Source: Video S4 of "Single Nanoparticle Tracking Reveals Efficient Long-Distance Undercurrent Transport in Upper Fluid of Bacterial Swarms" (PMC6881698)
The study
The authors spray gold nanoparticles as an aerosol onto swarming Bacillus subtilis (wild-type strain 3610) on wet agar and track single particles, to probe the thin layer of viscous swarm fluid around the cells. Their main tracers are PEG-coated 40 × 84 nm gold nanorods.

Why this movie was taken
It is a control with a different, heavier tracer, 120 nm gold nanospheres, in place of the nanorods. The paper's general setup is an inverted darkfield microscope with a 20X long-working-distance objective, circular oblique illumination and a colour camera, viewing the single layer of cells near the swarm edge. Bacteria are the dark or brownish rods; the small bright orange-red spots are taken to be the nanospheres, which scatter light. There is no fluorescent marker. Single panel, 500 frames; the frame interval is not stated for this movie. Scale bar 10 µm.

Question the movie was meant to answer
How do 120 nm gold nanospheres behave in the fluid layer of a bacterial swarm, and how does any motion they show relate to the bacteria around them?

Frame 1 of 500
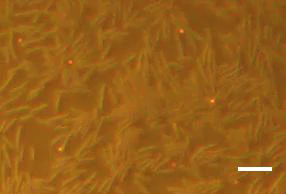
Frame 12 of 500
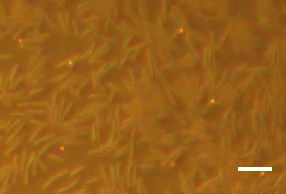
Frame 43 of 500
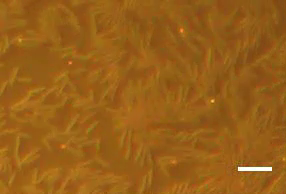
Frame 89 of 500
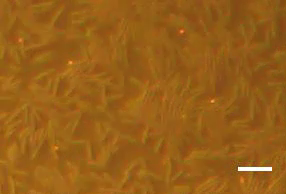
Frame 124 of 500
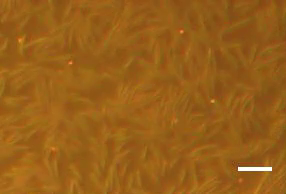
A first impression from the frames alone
The spheres that travel look dimmer than the spheres that stay fixed. Seen: the firm spheres are mostly bright and compact. The long-range travellers (the central one and the one entering from the right edge) are faint in most frames, and the bottom-centre sphere fades from view for part of the movie. The lower-left sphere is bright and loosely held, so the trend is not perfect. Inference: the mobility classes may be different heights in the film (dim means out of the focal plane) or different objects (bright aggregates against single or smaller particles). Either would change the control's meaning, because 'a 120 nm sphere is immobile' would mix tracer size with depth or aggregation. The notes explain mobility only by strength of holding.

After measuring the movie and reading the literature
The far-travelling gold spheres are the dimmest
In a control movie of gold particles on a bacterial swarm, the two that travel far are the dimmest of nine measured and give about half the light of most fixed ones, but among the other seven brightness does not predict movement, and the cause is untested.

What cannot be decided comes first: why the travelling spheres are dim. That needs raw frames, a focus stack, spectra and many more spheres, and this file has none of them.

Gold spheres of 120 nm were sprayed on a Bacillus subtilis swarm as a control. The authors say they sink through the film and stick to the agar. The movie shows more variety: of nine spots measured, four stay fixed, three wander within a few micrometres, and two travel tens of pixels across the cells. Detections across a gap in the tracks join the traveller pieces into two particles. A third, earlier dim traveller may be one of these on a previous visit.

Both travellers are dimmer than all seven other spheres, with about half the red volume of two typical fixed ones. In the same frames they have 0.44-0.51 of the response of a fixed sphere beside their path. They are not tracker noise, since empty-area tracks score far lower. The broader claim, that brightness follows mobility, fails. Wanderers are as bright as fixed spheres, one fixed sphere is itself dim, and neither nine nor seven particles show a significant trend. The bottom-centre sphere blurs and fades without moving more, then, sharp and bright, breaks free and moves about 20 pixels.

Strong defocus does not fit, because the travellers' first tracks are nearly as narrow as the fixed spots, although their late pieces are somewhat wider. Motion and compression contribute little: spots injected on the real tracks lose 0-14% at the settings nearest this file, more at harsher ones. Three readings remain, none above even odds. The travellers may be single or smaller particles against clumps. They may lose light through overlying cells, riding above them as nanorods do. Or, with two particles, it may be chance. Colour fits the first only loosely, since two fixed spheres are equally yellow. A small size difference could not itself give a 10-40-fold difference in step; whether a particle is held must decide that (inference).

In the nanorod movie brightness and movement run the other way, so dimness is no general mark of a moving tracer, and no other movie has nanospheres.

The paper does not report these travellers or sphere brightness in the passages, supplement and figures examined. An earlier bead study in this species already noted that beads stuck together or to agar stay still. What is left is a caution: this control holds at least two spheres that travel at nanorod-like rates, and its fixed spheres were not shown to be single.

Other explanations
1. Height without strong blur, about 27%. The microscope is inverted, so a sphere above the cells is seen through them. For: travellers move 1.2-2.7 µm per 10 frames, near nanorods in mmc2 (median 1.68 µm), which the paper puts about 2 µm above the cells; MSD slopes 1.13-1.39 against 1.38 for nanorods in Fig 3C; late pieces slightly wider. Against: first-track widths near fixed. Wanderer L also has slope 1.21, so the slope is not distinctive.
2. Chance with two particles, about 20%. For: 1/36 or 1/15, found after looking; no trend in the other seven. Against: the gap to F4 holds in almost every frame.
3. Motion blur and compression as the whole cause, about 8%. Injected equal spots on the real tracks, blurred and re-encoded: at the settings nearest this file's frame difference, movers lose about 0-8% (crf 14) and 4-14% (crf 18) against static; crf 23-28 mostly 5-25%, crf 33 more. Bottom-centre also dims in transit. Contributes, and narrows the gap to F2, but does not reach 50%.
4. Defocus as main cause, about 5%. Clear blur exists elsewhere (bottom-centre, 2.5 px).
5. Stray nanorods: disfavoured; rods in mmc2 have green/red 0.18, though focus and background differ.

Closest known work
Nearest opened: PMC4613199 (passages), fluorescent submicron beads in a B. subtilis swarm: some beads did not move because they stuck to each other or did not escape the agar surface, others are carried. Same: clumped or agar-bound tracers immobile, free ones advected. Left as new: per-particle brightness against movement for gold spheres, with only 2 travellers. PMC6881698 (source, opened): says spheres stick or sink; no travellers or brightness. Not opened, abstracts only: PMC5249096 (darkfield nanoparticle tracks split by motion type) and PMC11940356 (coupled gold spheres shift colour).

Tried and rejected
Unconstrained tracks jumped to bright fixed spots; discarded. Luma-integrated intensity rejected as main measure: empty tracks already give 180-344. First mmc2 correlation included scale-bar detections; redone without. Speed against brightness within single tracks: no significant relation after thinning (p 0.10 or more), though raw medians are lower in fast frames for most movers. Lighting gradient: rejected by local background and F4. Repeated frames: none.

